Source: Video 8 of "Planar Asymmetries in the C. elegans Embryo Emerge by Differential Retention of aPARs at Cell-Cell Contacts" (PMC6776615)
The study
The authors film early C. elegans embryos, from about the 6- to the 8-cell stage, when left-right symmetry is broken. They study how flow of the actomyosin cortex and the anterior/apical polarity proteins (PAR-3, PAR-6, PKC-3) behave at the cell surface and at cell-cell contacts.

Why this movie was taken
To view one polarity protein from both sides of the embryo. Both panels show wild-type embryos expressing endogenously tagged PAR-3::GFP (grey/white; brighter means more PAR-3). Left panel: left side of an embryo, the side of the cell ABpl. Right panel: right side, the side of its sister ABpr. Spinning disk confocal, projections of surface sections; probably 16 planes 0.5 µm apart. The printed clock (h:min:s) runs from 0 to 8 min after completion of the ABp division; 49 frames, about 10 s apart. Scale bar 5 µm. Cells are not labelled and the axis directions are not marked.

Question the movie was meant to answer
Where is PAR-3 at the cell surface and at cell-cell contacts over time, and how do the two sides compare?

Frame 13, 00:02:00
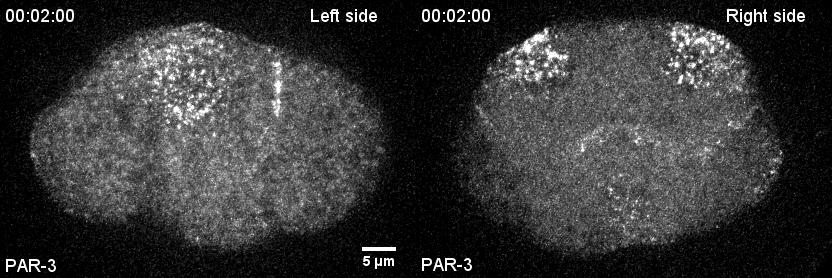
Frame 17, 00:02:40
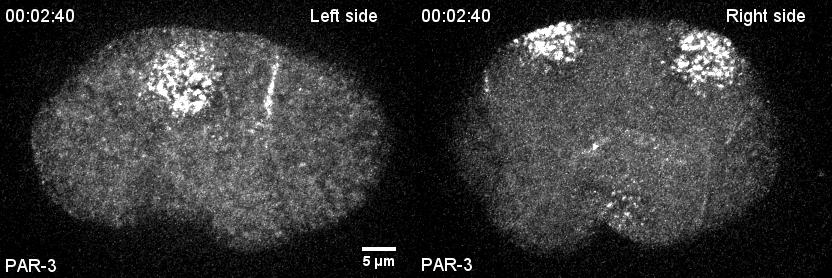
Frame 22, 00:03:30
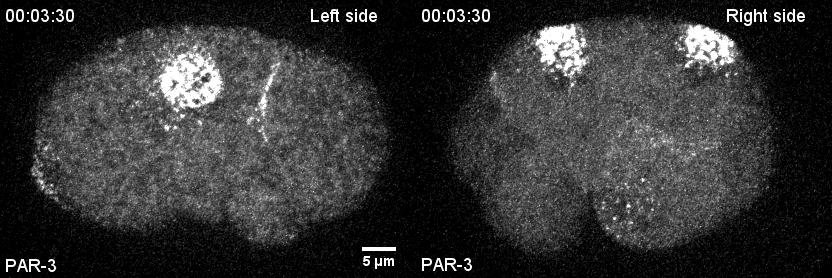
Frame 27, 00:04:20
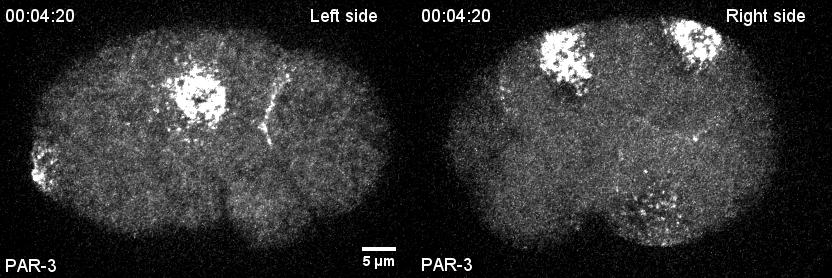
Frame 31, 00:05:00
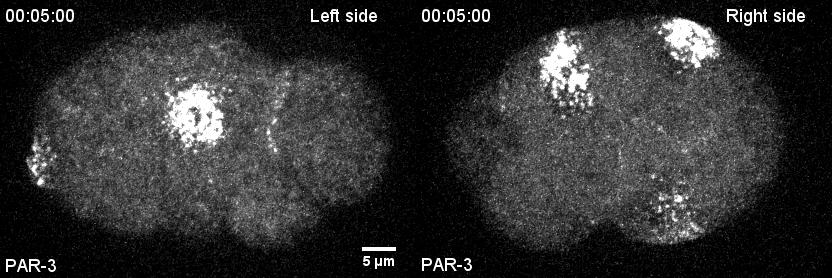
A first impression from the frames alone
The right side also carries a small PAR-3 file at the probable ABpr-P2 contact, over the same minutes as the strong left line. Seen: a short streak or file of PAR-3 puncta sits at the posterior edge of the probable ABpr, well away from its cap. It is visible from about 02:00, clearest around 02:40-03:30, weak by 04:20 and essentially gone by about 05:00. Earlier notes covered only the central right arc, not this streak. Its interval nearly matches the plateau of the left ABpl-P2 line. Inference: P2 may induce PAR-3 at its contacts with both ABp daughters. The left line could then look stronger partly because it lies flat in the imaged surface, while the right contact sits at the limb. This bears directly on whether contact enrichment is truly left-specific.

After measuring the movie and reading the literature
Polarity protein also marks a right-hand posterior contact
In the one early worm embryo filmed from the right here, the polarity protein PAR-3, reported to mark only the left sister cell's contact with the germline cell P2, also forms a short-lived line where the right sister probably touches P2.

What could not be tested comes first. No movie here combines right-side PAR-3 at this stage with a membrane marker or full depth, so the contact's identity is inferred and the PAR-3 result rests on one embryo. The paper's averaged data (n = 3) and its right-side stills do not show it.

After ABp divides, its left daughter ABpl carries a bright PAR-3 line against the germline cell P2. The paper calls this unique to the left and cites this very movie for its absence on the right. Yet a short file of puncta is visible on the posterior rim of the right daughter, ABpr.

The file is 5-6 um long and follows the boundary as it moves. Its ridge is 1.4-1.9 times the brighter flank from 150 to 310 s, above the 99th percentile of random lines in 17 of 17 frames. It also beats every one of 53-77 segments along the embryo's outline in 15 of 17 frames, failing only at the first and last, so edge-on projection alone is a poor explanation. The left line appears about 100 s earlier, reaches 2.45 and is brighter on display, though panels may be scaled differently.

Is it the ABpr-P2 contact? Probably. The paper labels the dim neighbour P2, and its map has P2 touching both sisters. Later, that dim cell flanks the whole file. In one other right-side embryo, PAR-6 is raised on the same stretch of rim at 2:40-3:40, which supports a contact there but says nothing about PAR-3. Against this, at 160-200 s the brightest part has little P2 signal beside it, so the corner with ABpl remains a rival.

The cause is untested. The central right arc, not at P2, reaches 1.79, so PAR-3 at right-side contacts does not require P2. Late onset may be recruitment or rotation into view. Whether the left line looks stronger because it lies flat cannot be decided from projections.

The paper measured this contact and found no difference from ABpr-ABar between about 40 and 360 s; its small bump at 240-280 s does not match this peak at 200 s. Supplement figures S1, S4 and S5 show no right-side PAR-3. No other paper found reports it.

Verdict: a real, weaker, transient PAR-3 file, probably at the right P2 contact, in 1 of 1 right-side movie. It softens 'no obvious localization' for that embryo only. Several embryos imaged at full depth with a membrane marker would decide whether it is general.

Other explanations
1. Dorsal end of a deeper ABpl-ABpr contact, or the three-cell corner: about 15%. For: the brightest spot at 200 s is at the top, beside near-background. Against: the file runs 5-6 um down the P2 side and later lies wholly beside the dim cell.
2. Free ABpr edge or limb brightening in the projection: about 5%. For: 2 of 17 frames do not beat the best limb segment. Against: 15 of 17 do, and the free rim just above is not bright (0.6-1.0 at 120-230 s).
3. Midbody or polar-body remnant: about 3%. A multi-punctum file following a boundary, not one dot.
4. Noise: under 2% (17 of 17 frames above the null).
Late onset: true recruitment or rotation of the contact into the imaged sections; the file cannot tell. Weaker left-right difference: real biology, embryo variation or tilt; not separable here.

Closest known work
PMC6776615 (source, opened): the nearest result. Same: PAR-3 at ABp-P2 in the 4-cell embryo, 'not restricted to one side', then at ABpl-P2; ABpr-P2 measured. Differs: it reports no ABpr-P2 localization. Left as new: a transient file at the probable ABpr-P2 contact in the paper's own example movie. PMC11383301 (opened by keyword only): PAR-3 asymmetry in the zygote; no match for ABp, blastomere, four-cell or cell contact. PMC7394549 (not opened): chiral flows in the AB lineage, search opening only. Six searches found no other report; openly licensed papers only.

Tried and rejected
Straight-strip measure: its control crossed the ABpr cap and gave streak ratios of only 0.79-1.35, so the early values were below 1; replaced by the traced ridge with a random-line null. That null is inflated by cap puncta before about 110 s and after 330 s; no claim there. Limb control added at review: 2 of 17 frames fail. Dorsal lobe in Video 9 wild type: ABpr or P2, undecidable, not used. ABpr-ABar seam: never above 1.31. Paths hand-seeded (jitter-tested). The claim of P2 induction and of equal left-right enrichment: dropped as untested.

